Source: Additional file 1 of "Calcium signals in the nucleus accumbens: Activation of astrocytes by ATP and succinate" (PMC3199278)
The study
The authors use confocal calcium imaging, immunostaining and patch-clamp recording in acute slices of the nucleus accumbens (NAc), a brain reward area, from 10-14 day-old male rats, to study glial calcium signalling and its relation to neurons.

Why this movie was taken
It is the basic recording of the ATP test. A 300 µm slice was loaded with Fluo-4 AM, a calcium dye (brighter when calcium rises) whose loading protocol is reported to label mainly astrocytes. ATP (100 µM) was ejected for 60 s from a glass micropipette just above the tissue; by the methods, this starts 3 min into a 10-min recording. One panel, one focal plane about 25 µm below the surface, one image every 2 s. The average of the pre-ATP images was subtracted, so colour shows signal above that baseline, not resting brightness; pseudocolour apparently runs from black through blue and purple to yellow. The methods give a field of 355 × 355 µm; no clock, scale bar or pipette mark is visible in the supplied frames.

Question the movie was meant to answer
Does Fluo-4 signal change in the slice around a local ATP application and, if so, where, when and in what pattern?

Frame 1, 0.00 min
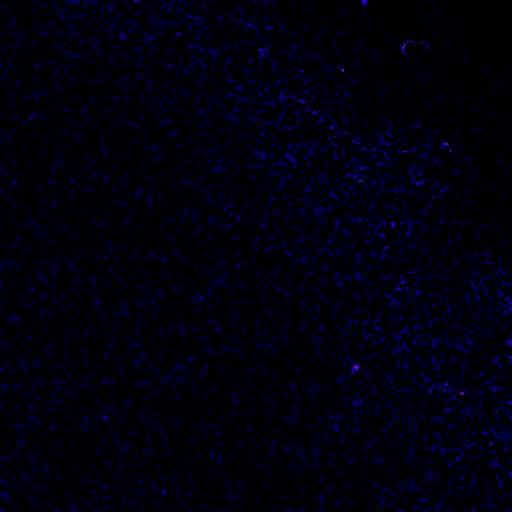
The tissue is a living slice of nucleus accumbens, where medium spiny neurons and their inputs are interwoven with astrocytes whose fine processes reach synapses and blood vessels. Astrocytes signal largely through calcium rather than spikes. In astrocytes elsewhere, extracellular ATP activates P2Y receptors, which act through phospholipase C and IP3 to release calcium from the endoplasmic reticulum, while P2X channels can admit it from outside. Pumps then restore the low resting level. Signals may pass between cells through gap junctions or further ATP release, and ectonucleotidases break ATP down, partly to adenosine. The local ATP pulse, due about 3 min in, mimics a burst of purine release and asks which cells respond, and how far and in what order the response extends.

For now the network is near rest: Fluo-4 is almost nowhere above its pre-ATP average, and the faint speckle is mostly noise. Because the baseline was subtracted, dark areas can still hold loaded, healthy cells. One spot about 6 µm across, small for a whole soma, and a few tinier ones stand above baseline. They could be spontaneous calcium events in single cells or processes, but one frame cannot separate these from slight movement of bright structures. The signal-free corner is probably poorly loaded tissue or lies beyond the slice edge.

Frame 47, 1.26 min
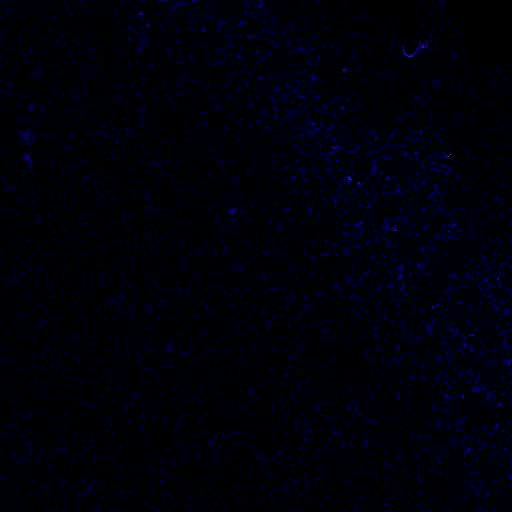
One cell far from the signal-free corner has fired a spontaneous calcium transient, well before ATP is due. Faint signal rose first in a patch about 10 µm away, at 0.90 min. One image later, about 3 s, a compact spot about 8-10 µm across, the size of a small soma, lit up; it was intensely bright from 0.99 to 1.07 min and is nearly back down by now. Weaker signal joins the two while the spot is bright, so the patch is probably a process of the same cell in which the event began, although a coupled neighbour is possible. Both leave a weak residue. No wave spread into the surrounding tissue, so the signal stayed local.

In astrocytes elsewhere, such events often come from IP3-gated release from the endoplasmic reticulum, followed by pumping back. That is likely here, but shape and dye cannot exclude a neuron: in striatal slices both astrocytes and putative neurons show slow, store-driven calcium events [PMC3893197].

The small spot seen at the start faded over roughly half a minute without returning, which favours the tail of a calcium event over movement. Otherwise the network remains quiet, with only flickering speckle.

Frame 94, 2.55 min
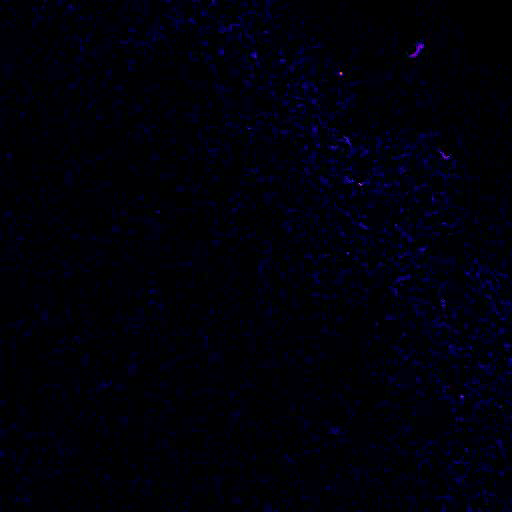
The network stays at rest as the ATP pulse approaches, with no coordinated calcium rise and no wave. The cell that fired spontaneously, and the patch beside it, lost their residual Fluo-4 signal by about 1.5 min and did not visibly fire again. This fits a single event from which the cell recovered, probably as pumps cleared its calcium.

Near the signal-poor corner, a curved structure roughly 15-20 µm long climbs slowly above baseline, and a few smaller spots brighten there too. They build or persist over many seconds to a minute, unlike the brief earlier transient. Slow calcium elevation in processes or unhealthy surface cells is possible, but slight tissue drift explains more: the curved structure first appears as a thin edge, and one tiny spot shifts by about 3-4 µm, so subtracting a fixed baseline would leave such outlines. These rises are therefore weak evidence of signalling and, with ATP due near 3 min, should not be read as the start of its response.

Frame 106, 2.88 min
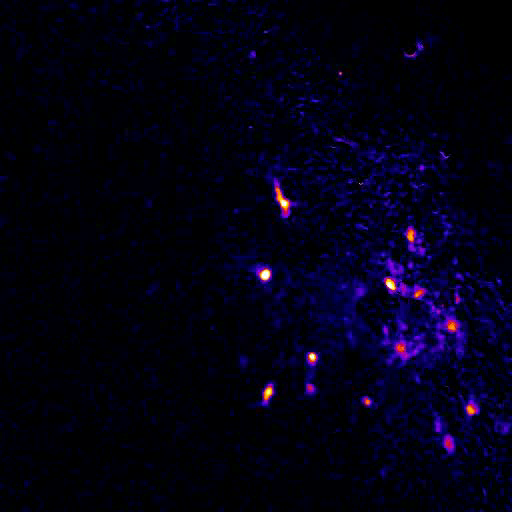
The network has switched from rest to a multicellular calcium response, almost certainly the start of its reaction to ATP; the slight lead on the nominal 3 min is within timing uncertainty. Fluo-4 first rose faintly in a cell cluster at 2.77 min. About 3 s later several somata there were bright, as were two cells roughly 75-95 µm away, and by now about a dozen have responded.

Cells between these bright ones stay near baseline, and some nearer cells rose after farther ones. That argues against a simple cell-to-cell wave. ATP probably spreads quickly through the fluid, and each cell answers according to its receptors and exposure. Such abrupt rises fit P2Y-driven store release, but P2X entry is equally possible. Mesh-like signal around the cluster is probably astrocyte processes.

The curved structure altered outline near the onset, but it had also done so earlier at rest, so it gives no clear sign that ejection moved the tissue. A mechanical contribution still cannot be excluded, because fluid ejected at astrocytes can by itself raise their calcium [PMC7724146].

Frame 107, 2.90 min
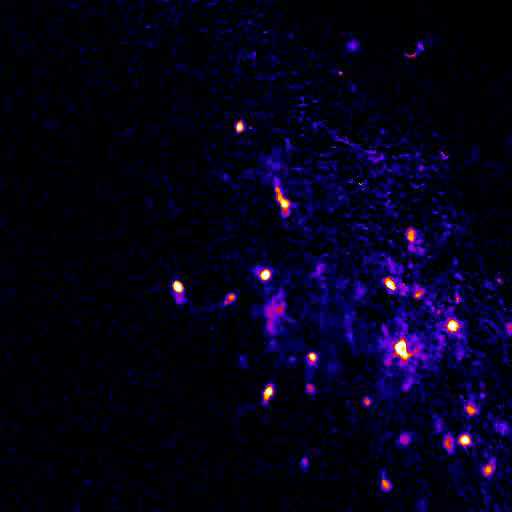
The response is still recruiting cells and spreading outward: within one image interval, about ten more cells rise above baseline. Several lie at the edge of the active area, including one about 60 µm from its nearest active neighbour and roughly 160 µm from the first cluster. That distant cell is already brighter than a newly active one nearer the cluster, which again suits ATP moving through the fluid, with cells differing in sensitivity, better than a relay between neighbours. Released ATP could still add to the spread.

Most cells that responded earlier hold their signal, so calcium entry or release still balances removal. Two clustered somata that were only moderately raised brighten sharply. One sits within a bushy halo about 40 µm across that was already partly raised, consistent with an astrocyte whose processes responded before its soma peaked, although overlapping neighbours could look similar. A new diffuse patch without a clear soma is probably processes or a cell out of focus.

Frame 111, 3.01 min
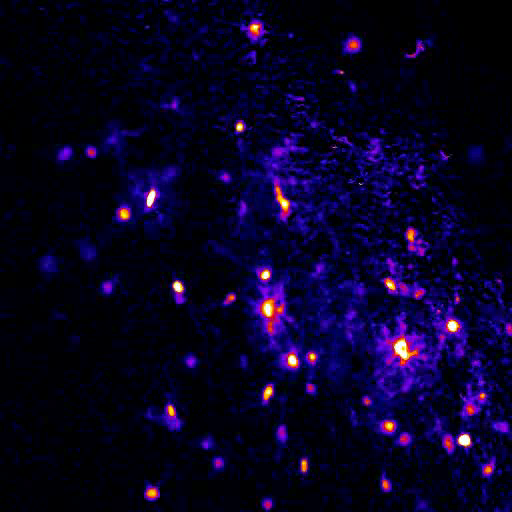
The response has now become field-wide: roughly twenty more cells rise in about 7 s, many of them outside the earlier active area. The outermost lie some 230-250 µm from the first cluster, about 70-90 µm beyond the previous limit, so the edge has advanced at roughly 15-20 µm/s. A blurred soma within the signal-poor corner has also brightened, so that corner holds at least some loaded, responsive tissue.

Recruitment is still uneven. One far cell rises before a neighbour about 40 µm closer to the cluster, and many gaps stay dark. ATP carried by fluid above the slice, with cells differing in sensitivity, fits this well. The rate alone cannot separate that from a relay, since ATP- and gap-junction-dependent waves in cultured astrocytes travel at about 9-23 µm/s [PMC5640625].

The diffuse patch without a clear soma now has one, which brightened within the existing haze. Farther out, a faint haze likewise precedes a very bright, elongated soma by a few seconds. Both suggest astrocytes whose fine processes reach threshold before the soma, though overlapping cells remain possible.

Most early responders stay high, so their calcium supply still roughly balances removal.

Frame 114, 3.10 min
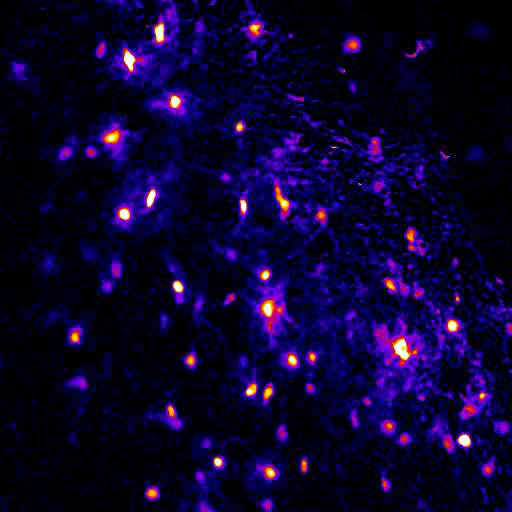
The response is still recruiting cells, but recruitment now fills gaps as much as it extends outward, and a few early responders are starting to recover. The brightest newcomers are two elongated somata roughly 240 µm from the first cluster, with a fainter cell beyond them. Meanwhile a cell only about 70 µm from the cluster rises late, and another brightens about 12 µm from one already active. Such mixed delays strengthen the case for differences in receptors, depth or ATP access, rather than an orderly relay between neighbours.

Several of the far somata, including one of that pair, light up inside haze that was already raised. This adds support for astrocyte processes responding before the soma, although other cells rise with no visible haze.

A handful of small somata that responded earlier have dimmed, while many others stay bright. If ejection is still running as scheduled, their calcium removal now outpaces supply, probably through receptor desensitisation, partial store depletion or pumping.

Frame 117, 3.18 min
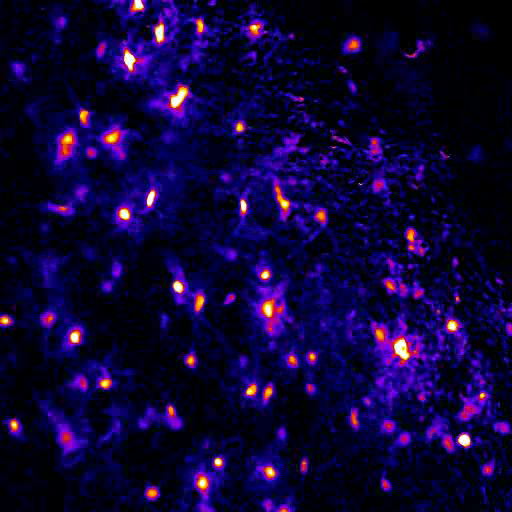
Recruitment continues, now mostly in the part of the field opposite the first cluster, where roughly a dozen more cells rise in about 5 s. One cell about 290 µm from the cluster brightens abruptly, a frame before another only about 225 µm away. Still nearer, a soma about 18 µm from the brightest cluster cell climbs only now. Distance therefore sets the overall order, with near cells mostly early and far cells mostly late, but it does not fix each cell's delay. That is expected if ATP spreads outward while receptors, depth or local access adjust the timing.

Process-first activation gets mixed support. Several somata, including the one about 225 µm away, brighten where faint signal was already present. But a cell with tapering branches, about 40 µm long in all and probably an astrocyte, lights up in soma and processes within one interval, so its order is unresolved.

A few earlier responders keep fading, while most somata stay high and some still climb. The slice thus holds cells at different response phases, with calcium clearance overtaking supply in only a minority.

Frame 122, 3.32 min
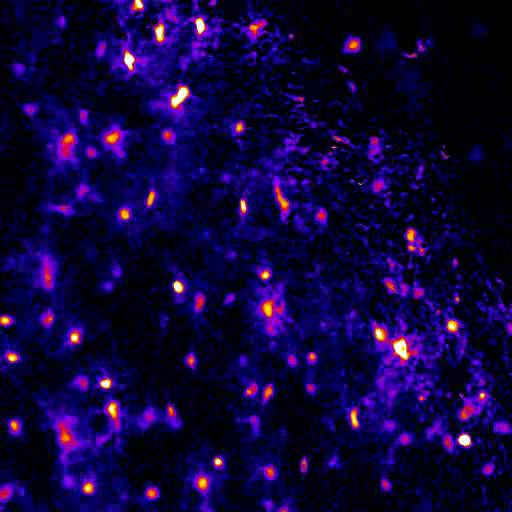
The slice is moving from recruitment toward a mixed state: late cells are still joining opposite the first cluster, while calcium recovery has spread to more of the earlier responders. About half a dozen newcomers appear roughly 200-300 µm from the cluster. One soma about 270 µm away climbs faintly, then becomes bright some 3-4 s later, which looks like release accelerating once a threshold is crossed.

The clearest newcomer adds support for process-first activation. A curved process was faintly raised before its apparent soma brightened and peaked over several seconds. With signal from a second cell, it borders a dark space about 13 µm wide, possibly an unresponsive neuron or a small vessel wrapped by astrocyte processes. Several cells seem to rise together, but an apparently repeated image blurs their order.

Many somata have partly dimmed, though ATP should still be flowing. One fades while a neighbour about 18 µm away stays bright, so decay depends at least partly on each cell's receptors, stores or pumps. The brightest cluster cell remains high.

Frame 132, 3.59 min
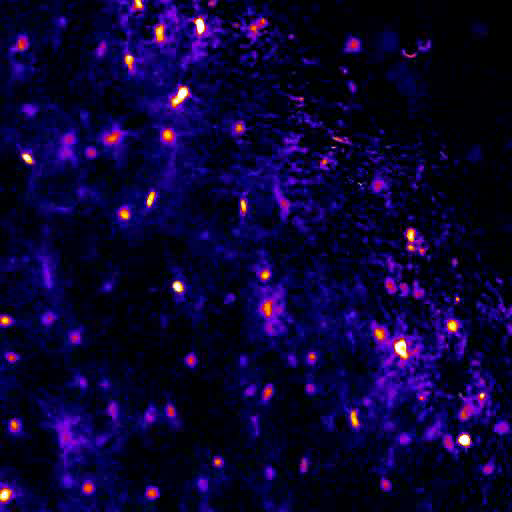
Recovery now outweighs recruitment, although ATP should still be flowing. Opposite the first cluster, many somata have dropped most of their signal, including the cell beside the dark space, and one large astrocyte-like soma has sunk nearly to the level of its lingering haze. Several cells in and near the cluster stay high, so either their exposure or their calcium supply lasts longer.

A few very late cells still join. Two somata about 275 and 310 µm from the cluster, near silent at 3.40 min, are raised by 3.45 min. The nearer one is the cell that fired spontaneously before ATP, so a cell able to signal on its own can still be among the last to answer. It peaks some 3-4 s later, with only a faint glow one image beforehand; the farther one soon dims. Another soma climbs gradually over about 10 s.

Three cells show something new: after partly dimming they rebrighten by 3.59 min, one of them from under half its peak, while cells around them keep fading. That suggests renewed release from refilled or only partly emptied stores, as in IP3-driven oscillations elsewhere, though one rebound each does not establish rhythm and renewed entry is possible.

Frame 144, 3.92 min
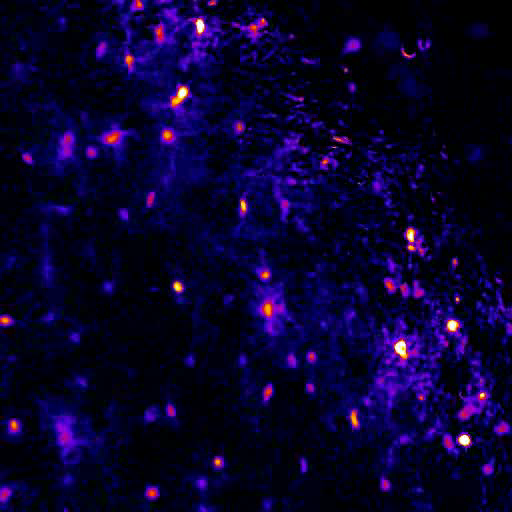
Recovery now dominates the network, but each cell follows its own course. Opposite the first cluster, several somata sink to or near baseline, mostly gradually. The clearest of the cells that had rebrightened peaks again near 3.65 min, then loses most of its signal by 3.92 min. An elongated neighbour about 20 µm away does nearly the same and falls to under half. Each has therefore given two distinct transients about 35 s apart, too closely matched to tell independent oscillation from a shared drive. The late responder that had fired before ATP also falls steeply, mainly in the last 6 s. Another bright soma, about 64 µm from the first of these, barely dims.

In the cluster, the late-responding soma about 18 µm from the brightest cell is back near baseline by about 3.75 min, while that cell stays maximal. A third, about 38 µm from it, brightens further, showing continued or renewed supply. Elsewhere a small, faint spot rises at 3.70 min and fades within about 8 s, perhaps a brief event in a process.

Because responses began near 2.77 min, the 60 s ejection may have ended by about 3.8 min. Declining ATP could therefore contribute to the latest fading, but such staggered recovery points mainly to cell-specific receptors, stores and clearance.

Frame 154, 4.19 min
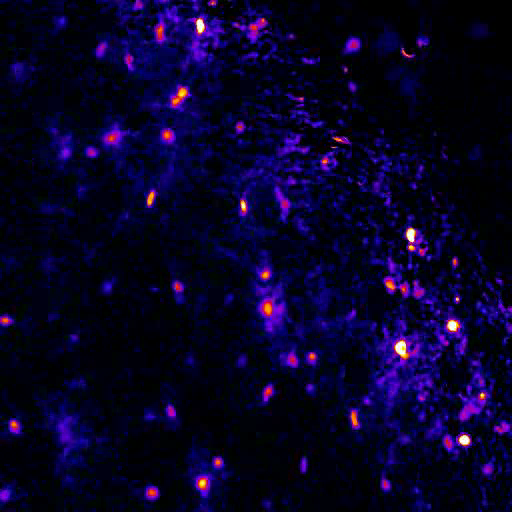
The network keeps recovering, but some cells raise calcium again against the general decline, around or just after the expected end of ATP ejection. The elongated soma that had already given two transients climbs from 4.00 min, peaks near 4.14 min and begins to ease: its third rise, at intervals of about 30-35 s. About 200 µm away, a soma that had responded strongly at 3.18 min and almost recovered climbs again from about 3.92 min, with haze developing around it, probably its processes. Two cells of the first cluster, among the earliest to respond, also strengthen. Repeated rises at such intervals support renewed release from stores, as in IP3-driven oscillations elsewhere, but lingering ATP or calcium entry could do the same.

Two small faint spots about 50 µm apart rise in succession and fade within about 10 s, possibly brief events in processes.

Elsewhere, one small soma is back at baseline by 4.00 min, another loses much of its signal by 4.05 min, and the large astrocyte-like cell keeps sinking into haze. The brightest cluster cells stay high, so residual ATP, continued calcium supply or slow clearance still holds them up; dye or display saturation could hide a partial decline.

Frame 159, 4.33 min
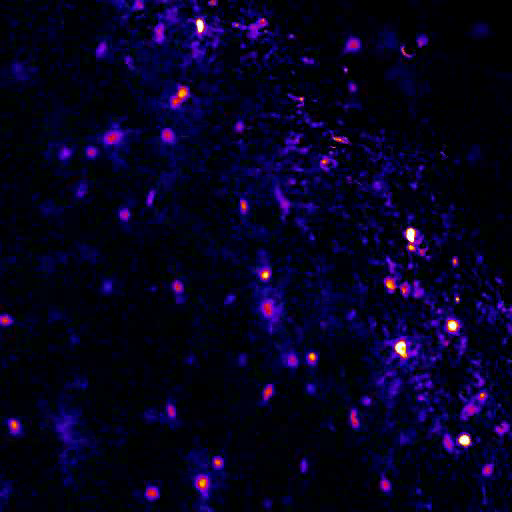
The network keeps clearing calcium, probably now with little fresh ATP, yet single cells still fire on their own schedule. The clearest decline is in the elongated soma that has just given its third rise: it is bright until 4.22 min, then drops to weak signal by 4.33 min, while another about 64 µm away dims more slowly. Haze around a large central soma fades along with the soma, suggesting recovery in processes too.

Against this decline, a soma barely above baseline at 4.22 min, which had given a modest response to ATP, rises by 4.25 min and is fading by 4.33 min. A second, about 34 µm away, brightens as the first fades. This is the cell that had already given two transients and returned to baseline, so it now rises a third time, about 45 s after the second and much more weakly. Such events fit self-ending release from partly refilled stores, as after IP3 production elsewhere. The sequence could reflect local signalling, but two cells could coincide by chance, and apparently repeated images blur the timing.

The brightest cluster cells remain near maximal, so prolonged elevation persists alongside these short events.

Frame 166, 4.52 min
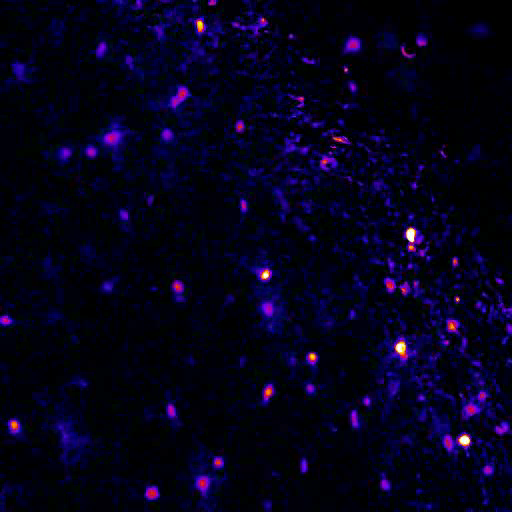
Recovery has now reached the first cluster itself. The cell about 38 µm from its brightest member, which had strengthened at 3.92 min, holds near maximum until about 4.38 min and then falls to a moderate level by 4.52 min. The brightest cell's peak area also shrinks slightly, while two others stay near maximal. Such long plateaus suggest sustained calcium entry or repeated release that finally falls below clearance, probably as ATP washes out and is degraded. The mesh around the cluster and an elongated process-like signal elsewhere weaken too, so fine processes are probably recovering along with somata.

The decline is not simply dye bleaching or focus loss, because a central soma brightens while its larger neighbour, about 23 µm away, fades. Another soma about 100 µm from it also climbs modestly, consistent with independent renewed release. Crescent-shaped outlines near the signal-poor corner persist or sharpen instead, and still fit tissue displacement better than calcium signalling.

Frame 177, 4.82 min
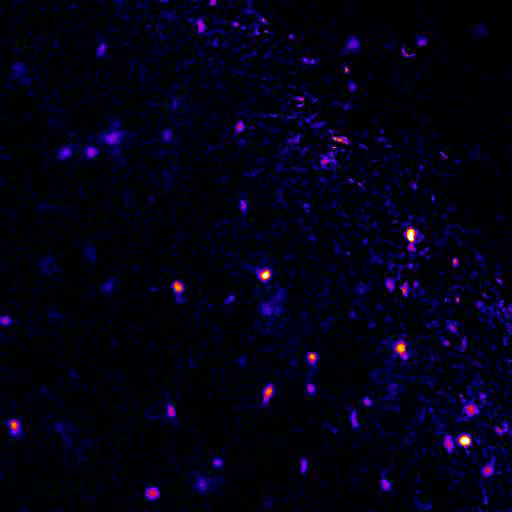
The network is now well into recovery, and calcium is falling in somata and fine processes at very different speeds. A small soma drops to baseline within about 4 s. By contrast, a two-lobed structure, either touching somata or one soma with a thick process, fades over about 18 s, its brighter lobe losing its lead first. Elsewhere a large soma sinks into weak haze, and a separate diffuse patch, probably processes, nearly disappears.

In the first cluster, the cell that had dropped to a moderate level becomes weak, mostly by 4.71 min. The brightest cells also lose peak signal but remain well raised, so their supply or slow clearance outlasts the expected ATP pulse.

One soma, about 60 µm from the persistently bright central cell, strengthens from about 4.71 min and stays high. This suggests renewed store release or entry, and argues against uniform bleaching or focus loss. The sharp outlines near the signal-poor corner largely persist, still favouring displacement.

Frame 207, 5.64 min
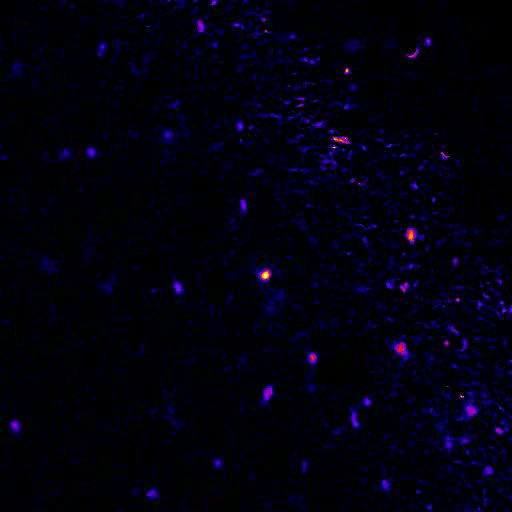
Most of the network is now close to its resting calcium level, more than 1.5 min after the expected end of ATP, but cells are getting there by different routes. One of the last maximal somata, about 180 µm from the persistently bright central cell, fades slowly, drops fastest between 5.10 and 5.37 min, and is faint by 5.64 min. This suggests that pumping finally overtook a failing supply. The soma that had strengthened at 4.71 min declines from about 5.0 min and is weak by 5.37 min, so its renewed rise was transient.

A soma about 105 µm from the central cell dims by 5.10 min, modestly recovers by 5.51 min, then dims again, possibly another small store release. The central soma alone barely declines while nearby haze fades; sustained entry, poor clearance or cell damage could explain this.

Near the signal-poor corner, a crescent and neighbouring spot shift together by about 4 µm. This confirms that tissue displacement contributes there.

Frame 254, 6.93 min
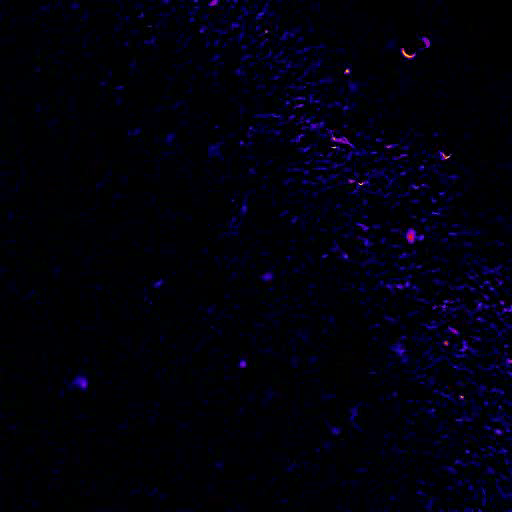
The network has almost returned to rest, and the last strongly raised cell has now recovered. The persistently bright central soma stays near maximal until about 5.86 min, dims visibly by 6.30 min and is faint by 6.93 min. This weakens my earlier suggestions of damage or poor clearance: its calcium removal works, so a long-lasting supply, such as sustained entry, more likely delayed recovery. Another soma about 105 µm away, nearer the signal-poor corner, dims only slightly and is now the slowest to recover.

Many other residual somata fade gradually, then several in widely separated places lose much of their remaining signal within a single image near 6.74 min. Cells clearing calcium on their own schedules would not do that, and the tissue texture changes and the crescents sharpen around the same time. A small tissue or focus shift therefore explains most of this shared last drop, and any residual calcium below it is hidden.

A compact spot steps up in that same image, so it is probably displacement too. A soma with surrounding haze about 110 µm from it had responded to ATP and returned to baseline; it now rises a few seconds later, over several images, and by 6.93 min is still raised. That fits a new transient better, though the recent shift leaves some doubt. No wave follows so far.

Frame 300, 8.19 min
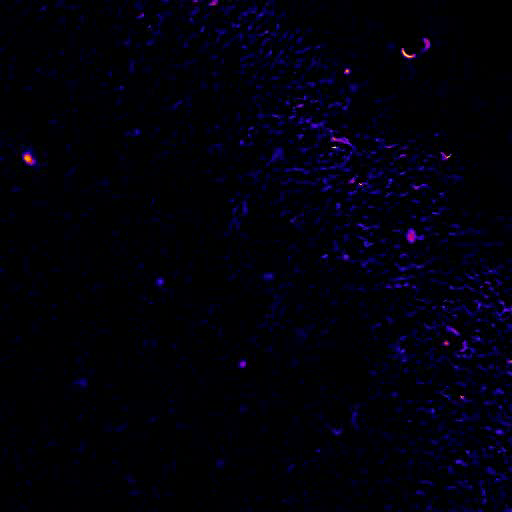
The network is back near rest, and isolated cells again raise calcium without recruiting neighbours. Far from the signal-poor corner, the cell that fired spontaneously before ATP, and later joined the ATP response among the last, fires once more: silent at 7.86 min, it is intensely bright at 7.89 min, with radiating branches about 25-35 µm across that suggest astrocyte processes. Soma and branches rise within the same image. By 8.19 min the halo is nearly gone while the soma, about 10 µm across, remains moderately raised. Faster clearance in thin processes, with their high surface-to-volume ratio, could explain this, though their weaker signal would also vanish first.

About 290 µm away, an elongated soma that had responded to ATP at length rises from 7.70 min, peaks near 7.84 min and is weak by 7.97 min. With no wave between them and ATP long past its expected end, these are probably independent events, likely from IP3-gated stores. Because the first cell had fired before ATP, its activity now needs no after-effect of the pulse.

The hazy soma that rose at 6.93 min is weak by 7.15 min, fitting a transient with a small persistent residue. The compact spot stays essentially unchanged, as displacement would leave it. The slowest-recovering soma dims only slightly.

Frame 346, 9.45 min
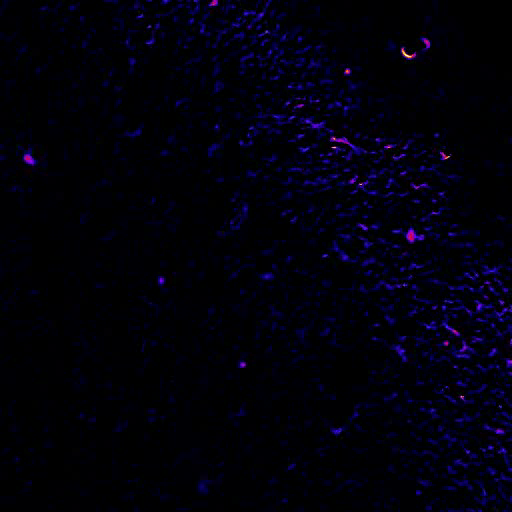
The network stays near rest, but the spontaneously active cell rises yet again. It falls to weak signal by 8.41-8.60 min, climbs again by 8.82 min, is bright at 9.04 and 9.23 min with partial dips between, and has largely dimmed by 9.45 min. This episode comes a little over a minute after the one at 7.89 min; it builds in steps, lasts longer and shows no comparable halo, so it stayed mainly in the soma. In astrocytes elsewhere, such repeats often reflect IP3-gated stores that empty, refill and release again, and the dips suggest several small releases run together. That is probable here, although the intervals are irregular and calcium entry is possible. Slow store-driven events also occur in striatal neurons [PMC3893197], but the branched halo seen earlier favours an astrocyte. No neighbour visibly follows, so the signal remains local, more than 5 min after ATP should have ended.

The slowest-recovering soma no longer dims, and if anything strengthens slightly. It may be held by a small persistent calcium supply, but tissue displacement near the signal-poor corner, where the crescents also persist, could leave the same fixed residue.

